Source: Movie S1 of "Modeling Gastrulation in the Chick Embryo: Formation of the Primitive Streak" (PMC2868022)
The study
The authors use multi-cell computer simulations to test which cell behaviours (chemotaxis, differential adhesion, alignment of movement between neighbours, cell division) could account for primitive streak formation in the chick embryo, and compare the simulations with experiments.

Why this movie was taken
It is the experimental reference, a real chick embryo rather than a simulation. One panel: a greyscale time-lapse of the embryo with white lines overlaid, a velocity vector field calculated from the images. Line length represents cell flow speed; which end of a line is its head is not stated. The thick horizontal white bar at lower right is a speed key (1 µm/min), not a length scale. No fluorescent marker or treatment is mentioned. Recording starts at stage HH1; the related figure uses images at 0, 300 and 800 min. Frame interval, total duration, length scale and orientation are not given, and no structures are labelled in the frames.

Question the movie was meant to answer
How do the cells of the embryo move, in direction, speed and overall pattern, during the period of streak formation, and does this change with time?

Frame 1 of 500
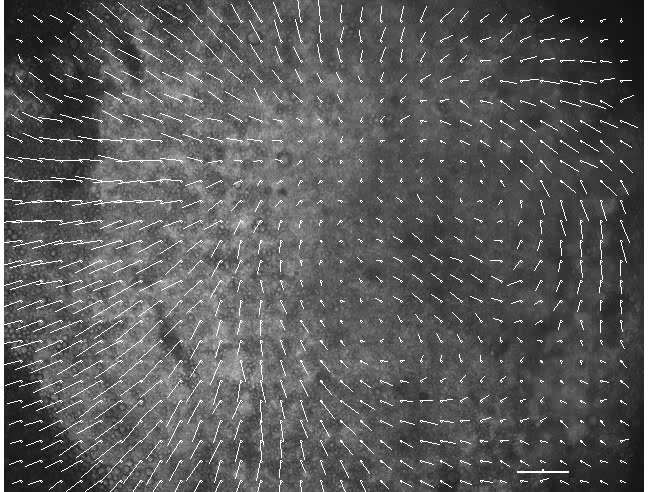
The chick embryo at HH1 is a flat disc on the yolk. Its upper layer, the epiblast, is an epithelial sheet that will supply the embryo's tissues, while the hypoblast is assembling beneath it. Around the central area pellucida lies the yolkier area opaca, whose margin spreads outward. From other work, signals at the posterior margin (Vg1, Wnt, Nodal, FGF) induce mesendoderm there, and epiblast cells stream in two counter-rotating "polonaise" flows that meet at the posterior midline, where the streak forms and extends anteriorly. Cell intercalation, ingression, chemotaxis and division have all been proposed as drivers; this recording supplies the real flow against which simulations of such behaviours are compared.

At this point the tissue shows no distinct streak, but its cells already move coherently: neighbouring vectors are nearly parallel. Each line starts at a small ring on a regular grid and points the way the tissue moves, so the yolkier tissue is moving outward, and the sheet as a whole is expanding. The fastest regions, toward the periphery, move at roughly 0.5 to 0.6 µm/min, while a broad central region is almost still. In other embryos, edge cells crawling on the vitelline membrane drive such spreading (PMC9490332), though settling or stretching in culture could contribute. On the side opposite the fastest radial flow, the vectors curve around a slow spot, with outer tissue and inner tissue moving in opposite senses. That may be an early rotation, but one frame cannot establish a polonaise.

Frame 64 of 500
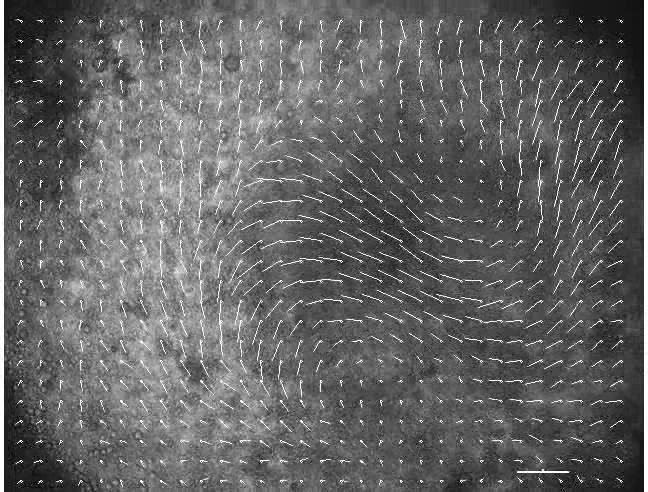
The embryo has switched from spreading at its rim to a coherent rotational flow within the disc. The once nearly still central tissue now moves as a broad stream at roughly 0.4 to 0.5 µm/min toward the yolkier tissue. It bends along the edge of that tissue, skirts a slow spot on one flank and passes a second slow spot on the other, a pattern compatible with two incomplete, counter-rotating polonaise vortices. The early curvature noted before now looks more like genuine rotation. Since polonaise streams run anteriorly along the midline, the end the stream leaves is probably posterior.

The radial flow did more than fade. Yolkier tissue and rim near the head of the stream first moved outward, then reversed and moved inward from about frame 37, so the imaged sheet passed from net expansion to net compression, which is now easing. The central stream rose over the same frames, peaked and has already slowed slightly. A reversal fits poorly with steady margin spreading alone; settling or recoil of the sheet in culture is a likely contributor, although tissue being drawn into the new flow could also pull the rim inward. No streak is visible. Such smooth turning across many cells suggests a mechanically connected epiblast, probably driven by regional intercalation or contraction, but flow alone cannot separate these from chemotaxis.

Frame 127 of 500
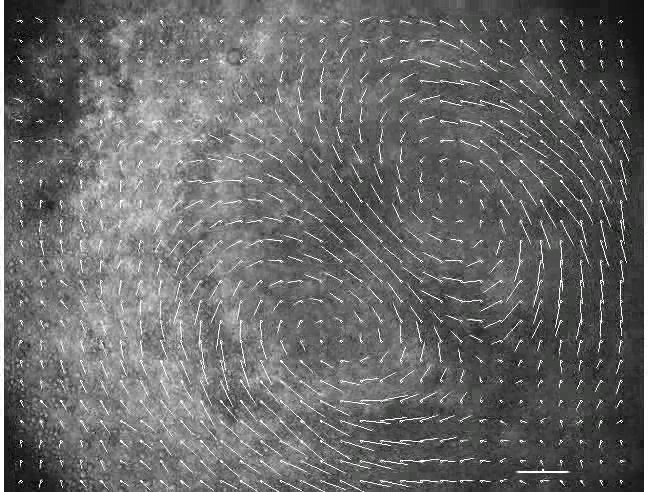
The epiblast has now organised into a full polonaise: two counter-rotating vortices flank a shared midline stream. The flows close around the slow centres first on one flank, then on the other, and persist for the rest of the interval. The fastest limbs move at about 0.6 to 0.7 µm/min and the midline stream at about 0.4. Outer vectors I read as possible sheet drift now look largely like the return limbs.

Travelling tissue features agree with the lines on the flow's sense: a dark patch on one outer limb moves around toward the end of the stream farthest from the yolkier tissue, while tissue in the stream moves toward the yolkier side. Cells therefore sweep back along both flanks, converge at the far end and return along the midline, making that end posterior.

In other chick work, such flow accompanies oriented intercalation of posterior epiblast cells and actomyosin tension at the embryo margin, which may be acting here. Paired rotation fits a continuous sheet compensating for midline advance, though it does not exclude chemotaxis.

Where the two return limbs meet, a short, faint dark patch has begun to form on the posterior midline, detectable from about frames 93 to 108 and slowly lengthening. It is probably the first sign of the streak. The midline stream was already running by about frame 37, so large-scale flow precedes any visible streak here, as it can in other embryos (PMC11087055).

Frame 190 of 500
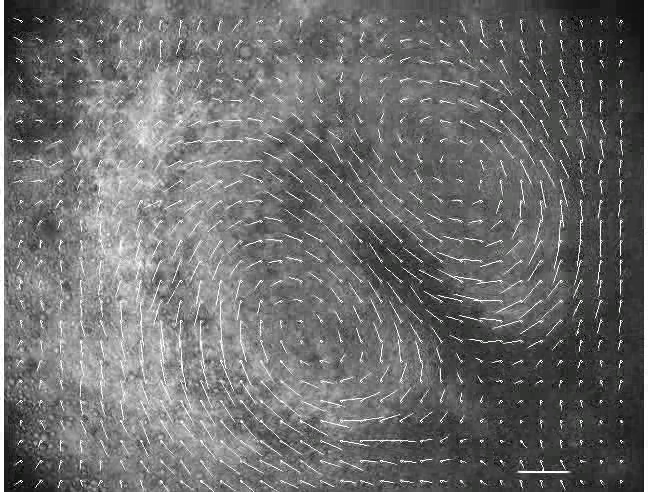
The epiblast now appears to be building the early primitive streak. A dark, elongated band has condensed along the midline stream between the vortices, where the two flows converge. It has about doubled in length since frame 123 while narrowing by roughly a third, as expected of tissue that converges on the midline and extends along it. Its front advances toward the yolkier tissue, which confirms that end as anterior, and its rear also creeps posteriorly, more slowly. Darkening may mean thicker tissue, as mesendoderm cells crowd together and perhaps begin to ingress; surface flow carrying already dense posterior cells forward could contribute, and ingression itself is not resolved.

The polonaise persists, with peak speeds still near 0.6 to 0.7 µm/min, but its reach has changed. The vortex beside the yolkier tissue has recruited a wider return limb from that tissue, while flow has weakened on the far outer edge of the other vortex. Epiblast cells are probably still converging and intercalating posteriorly. A chemotactic advance of streak cells could look similar.

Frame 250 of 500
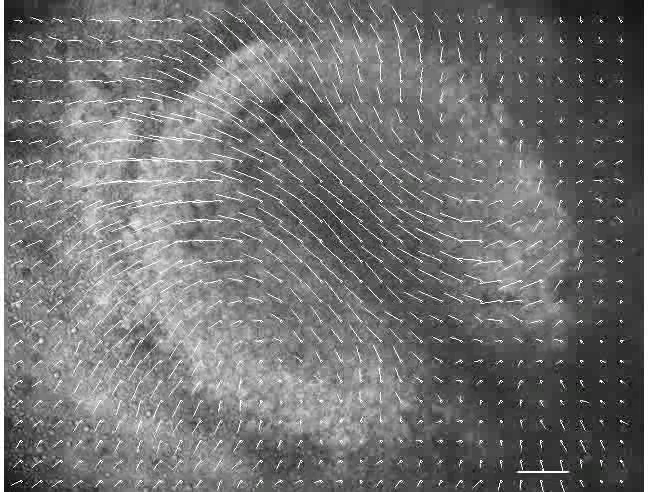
The embryo's paired polonaise has given way to a broad, fan-like advance, so midline movement no longer returns within the disc. The return limb of the vortex farther from the yolkier tissue faded first. The other vortex's centre then slid posteriorly and opened. Midline cells meanwhile sped up, from about 0.4 to about 0.6 µm/min, while posterior and far lateral tissue stays slow.

The dark midline band keeps elongating, by roughly half again over most of this interval, and now spans much of the disc's long axis. It lies exactly along the stream, its front moves anteriorly and its rear still extends slowly backward, which strengthens the streak reading. In other embryos too, the streak grows in both directions, with forward flow dominating early (PMC7511600). Toward the end the band widens and its edges soften. Cells spreading beneath the epiblast after ingression could do this, as could a change of thickness or focus; ingression is not resolved.

Yolkier tissue ahead and to the sides shifts outward, so the flow diverges. A pale horseshoe, open posteriorly around the band, sharpens around the disc, perhaps the border of the area pellucida or displaced lower-layer tissue. Area opaca expansion may now be adding to axial elongation; drift of the embryo in culture could contribute. Strong midline advance without closed vortices shows that these need not accompany it throughout.

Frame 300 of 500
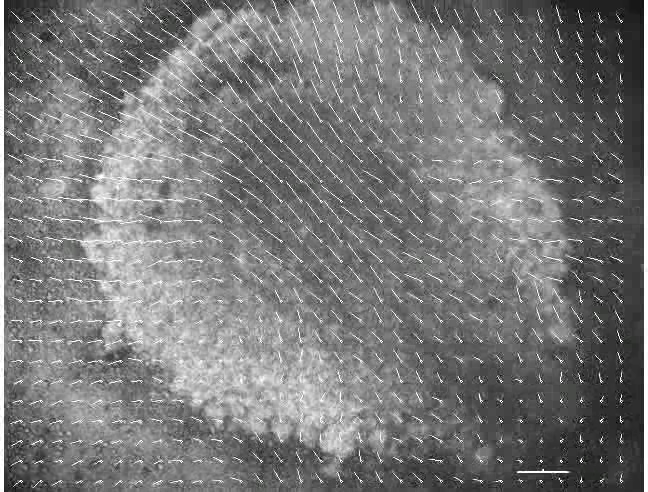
The embryo is now spreading along the axis, and the last curved flow has straightened into a fan of nearly parallel lines. The anterior and adjacent flank borders of the pale horseshoe move steadily outward, while its posterior tips and far flank hardly shift. That difference favours real expansion or stretching of the tissue over simple drift, at least within the disc. Midline flow eases from about 0.6 to about 0.5 µm/min. Outside the far flank, weak vectors become more aligned, so some whole-sheet motion may be added.

The horseshoe's outer edge sharpens into clumps and lobes, and dark spots within it travel outward with the edge. It is therefore moving tissue, probably yolky germ-wall or lower-layer cells, carried or migrating outward; cell identity is unmarked.

The streak's dark band loses contrast from its anterior part backward, leaving a posterior remnant on the same axis and a broad, rounded dark zone at the front of the disc. Strong axial flow continues along the line it occupied, so the streak has probably changed thickness or focus, or its cells have begun to disperse, rather than vanished. The image alone cannot choose between these.

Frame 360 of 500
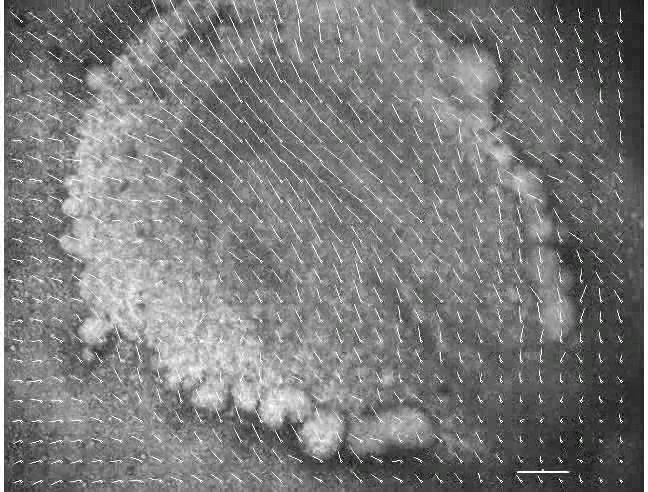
The streak's axis is becoming visible again as a fine line. Along the posterior midline, where the dark band lay, a narrow pale line flanked by dark edges emerges and gains contrast. It is probably a primitive groove or ridge forming within the streak, though a fold or lower-layer strand could look similar. The broad dark zone lies ahead of it and moves anteriorly.

The flow is becoming more uniform in direction. Sideways lines on the near flank shorten and tilt toward the axis, those on the far flank swing round, and slow lateral tissue toward the posterior speeds up a little. Speed stays graded, however: about 0.5 µm/min in the middle and anterior midline, half that in the posterior midline and about 0.1 at the posterior corner. The axis is therefore still stretching, with some drift probably added. The anterior and near-flank rim still moves outward, but much of the far flank now shifts inward and its posterior tip barely moves, so shear or slight narrowing may accompany the stretch.

The horseshoe's loose edge gathers into rounded lobes, and faint posterior fragments merge into a compact mass. Cohesive yolky germ-wall or lower-layer cells are probably retracting and rounding up under tissue tension; edge curling in culture could look similar.

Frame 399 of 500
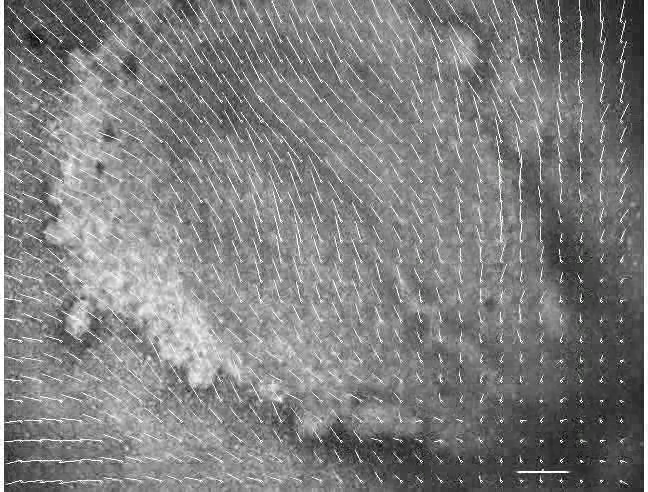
The embryo is spreading faster away from its posterior end. The anterior midline stream rises to about 0.65 to 0.7 µm/min, and once slow tissue outside both flanks reaches about 0.4, along diverging paths, while the posterior corner stays almost still. The near-flank edge and a separate clump beside it shift outward, and the far flank's anterior lobe moves forward. This graded fan favours expansion over drift. Area opaca spreading probably contributes alongside axial elongation.

The horseshoe's rounded lobes fade in sequence, far flank first and then posterior, while the near flank keeps a thinner bright rim. Cells there may be flattening and dispersing into the sheet, or tilting out of focus. Brief crosswise vectors over fading lobes may therefore reflect brightness change rather than cell movement.

Inside the disc, the fine midline line sharpens and develops a kinked, branched posterior part with dark edges, and a fainter dark line now continues it anteriorly to the narrowing dark crescent at the front. The two together span much of the disc, as a maturing streak with a groove would, and near-flank flow tilts toward them. Without a marker, a fold or lower-layer strand remains possible for either part.

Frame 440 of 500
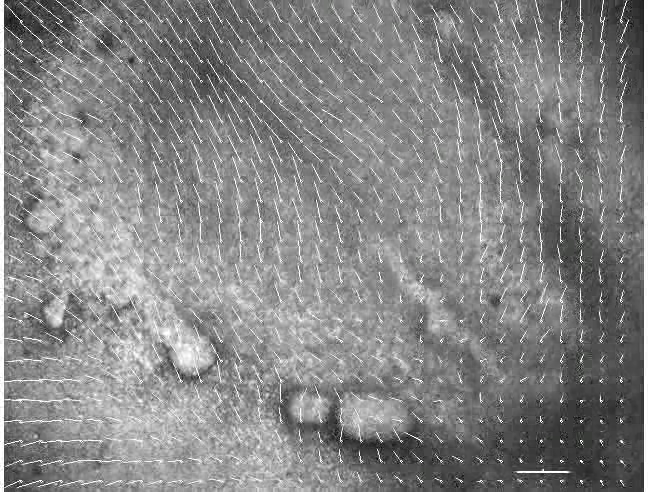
The posterior streak region is becoming conspicuous: the fine midline line brightens and sharpens into a pale cord, its contrast roughly doubling since about frame 400. It lies on the axis of the earlier dark band and continues anteriorly into a dark midline tract that ends in a dark spot. The cord is probably the grooved or thickened posterior streak, and the tract its anterior part or midline tissue beyond it. A fold or lower-layer strand could look similar to the cord, and ingression is not resolved. The cord's cells slow to about 0.1 µm/min while tissue ahead still advances at about 0.4 to 0.5, so the axis between them is stretching.

Meanwhile the pale horseshoe breaks apart. Its near-flank limb thins and rounds into a bulb at its posterior end, and the small fragments bridging it to the posterior masses vanish. Those masses become two smooth, dark-rimmed bodies that hardly move, whereas the limb is carried anteriorly. Cohesive germ-wall or lower-layer tissue probably tears under this stretch and then rounds up through its own tension. The posterior lobes' return after their earlier fading fits a focus or height change better than dispersal.

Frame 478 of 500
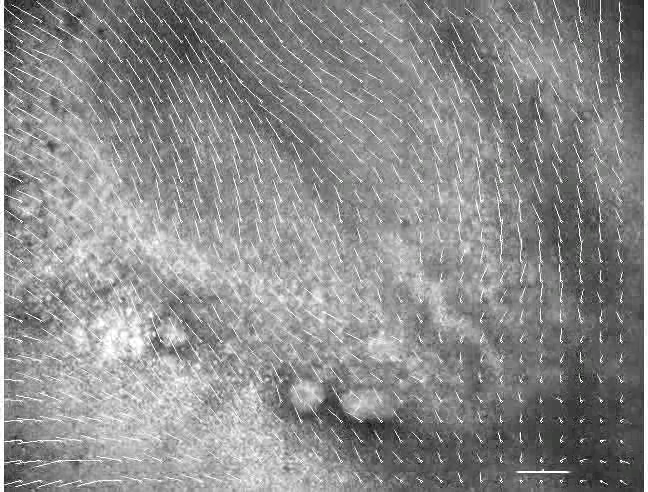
The embryo's fan of movement is narrowing mainly on one side: flow outside the far flank swings closer to the axis, while that outside the near flank hardly turns. The midline stream still runs at about 0.45 µm/min. Tissue at the posterior corner remains nearly still, so the sheet is still stretching rather than only drifting, though part of the shared motion could be drift in culture.

The pale cord barely moves or lengthens, though its outline softens anteriorly, and its contrast holds. The dark tract ahead of it darkens and narrows into a clear straight line, so cord and tract now form one continuous axial structure running the length of the visible disc. That continuity favours a mature streak, or a streak with midline tissue laid down ahead of it, over an isolated fold. Which cells make each part is unmarked.

The near-flank bulb loses its stalk and shrinks to a small round body, while a bright, granular cell cluster builds up beside it. The larger posterior mass shrinks abruptly early on; its smaller neighbour persists. Yolky cells are probably detaching, contracting or spreading, but tilting or sinking is possible too. Brief radiating vectors over the shrinking mass may reflect its brightness change rather than cell flow.

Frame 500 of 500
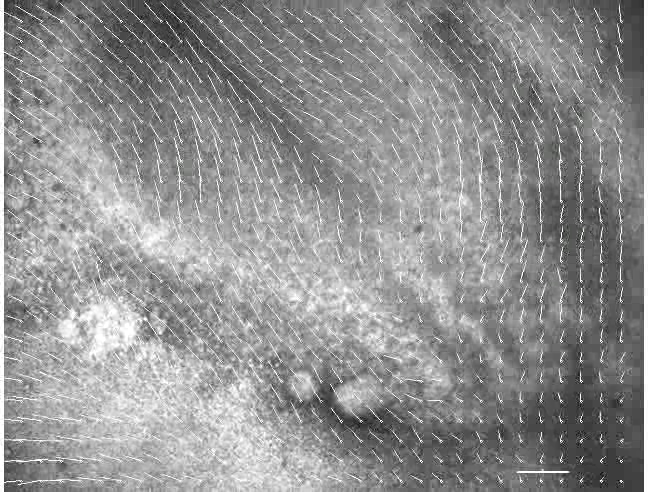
The embryo's flow changes little in this short interval. The midline stream eases slightly, to about 0.4 µm/min, and far-flank tissue keeps moving at about 0.2 to 0.3, slanting toward the midline. The posterior corner still moves slowest, so the sheet is still shearing and stretching, with culture drift possibly adding to this.

A granular pale band along the disc's near flank sharpens and extends posteriorly, where a once-separate patch lengthens and joins it. Cells may be crowding or thickening there, but its place at the disc's edge suits a border or lower-layer strand better than a streak; a focus change is also possible. Crosswise vectors at its growing end may reflect brightening. The axial line holds: the pale posterior cord keeps its place without extending, and the dark tract ahead of it stays sharp and straight.

The bulb's remnant dwindles almost away, while the adjacent cell cluster stays compact. The larger posterior mass rounds up and regrows slightly, so its earlier shrinkage was probably partly tilt or focus.

Overall, the flow passes from radial spreading, through a brief inward reversal, to polonaise and then axial extension. A probable streak appears on the posterior midline during the polonaise, elongates as the vortices open, and persists as a fine axial line.

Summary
The chick epiblast is a mechanically connected sheet, so local cell behaviour can move tissue across the whole disc. From other work, posterior signals induce mesendoderm, and intercalation with actomyosin tension at the margin helps drive the flow that accompanies streak formation. The frame interval is unknown, so times are frame numbers. At frame 1 (HH1), peripheral tissue moved outward while the centre was nearly still. Between about frames 37 and 64 the rim ahead of the stream reversed inward as a midline stream arose. By frames 127–190, two counter-rotating vortices, the polonaise, flanked that stream. On the posterior midline, where they converged, a dark band, probably the primitive streak, appeared at about frames 93–108. It doubled in length while narrowing between frames 123 and 183, and was about half as long again by frame 243. The vortices opened between frames 190 and 250, and by frame 300 flow formed an anteriorly directed fan, graded from a slow posterior to a fast anterior midline. The band lost contrast around frames 258–288. A fine line, probably a groove or ridge in the streak, then emerged on the same axis and persisted to frame 500. A pale horseshoe of probable germ-wall or lower-layer tissue appeared around the disc and later broke up.

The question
The movie answers this well for flow. It shows that flow is coherent between neighbours and changes with time: outward at frame 1, paired vortices at frames 127–190, a fan at frame 300, and stretching axial flow at frames 399–500. The lines start at small rings and point downstream, as travelling tissue features confirm, so cells move posteriorly along the flanks and anteriorly along the midline. The fastest tissue moves at about 0.5–0.7 µm/min throughout, so pattern changes more than top speed. The midline stream begins before the streak is visible, and the streak elongates both during the polonaise and as it opens. Streak identity rests on position, growth and alignment, without a marker. Vectors show tissue flow rather than individual cells and may include culture drift, and the movie cannot separate chemotaxis, adhesion, alignment and division.

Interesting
1. The vortices decayed unequally (frames 190–250), the one farther from the yolkier tissue first, while midline advance sped up and the streak kept lengthening. Return flow may depend on local margin tension, or drift may mask it. In other embryos, streak elongation can proceed despite altered polonaise flow (PMC11087055). I am confident of the change, not its cause. Subtracting fixed-reference drift, then laser-cutting the margin on one side, would test this.

2. The dark early streak lost contrast and was replaced by a fine pale line with dark edges on the same axis (frames 258–360). A groove forming as cells ingress, lateral dispersal of ingressed cells, or a change of focus could each do this. The change is clear, its meaning uncertain. Optical sectioning with a membrane label and a mesendoderm marker such as Brachyury would distinguish them.

3. Outward flow reversed to inward flow near the stream's head before the polonaise formed (frames 1–64). Edge cells crawling on the vitelline membrane normally spread the margin (PMC9490332), so the reversal could be recoil while the culture settles, or tissue drawn in by the new flow. I favour settling, with low confidence. Repeating with longer equilibration, tracking fixed beads and blocking edge-cell attachment would distinguish them.

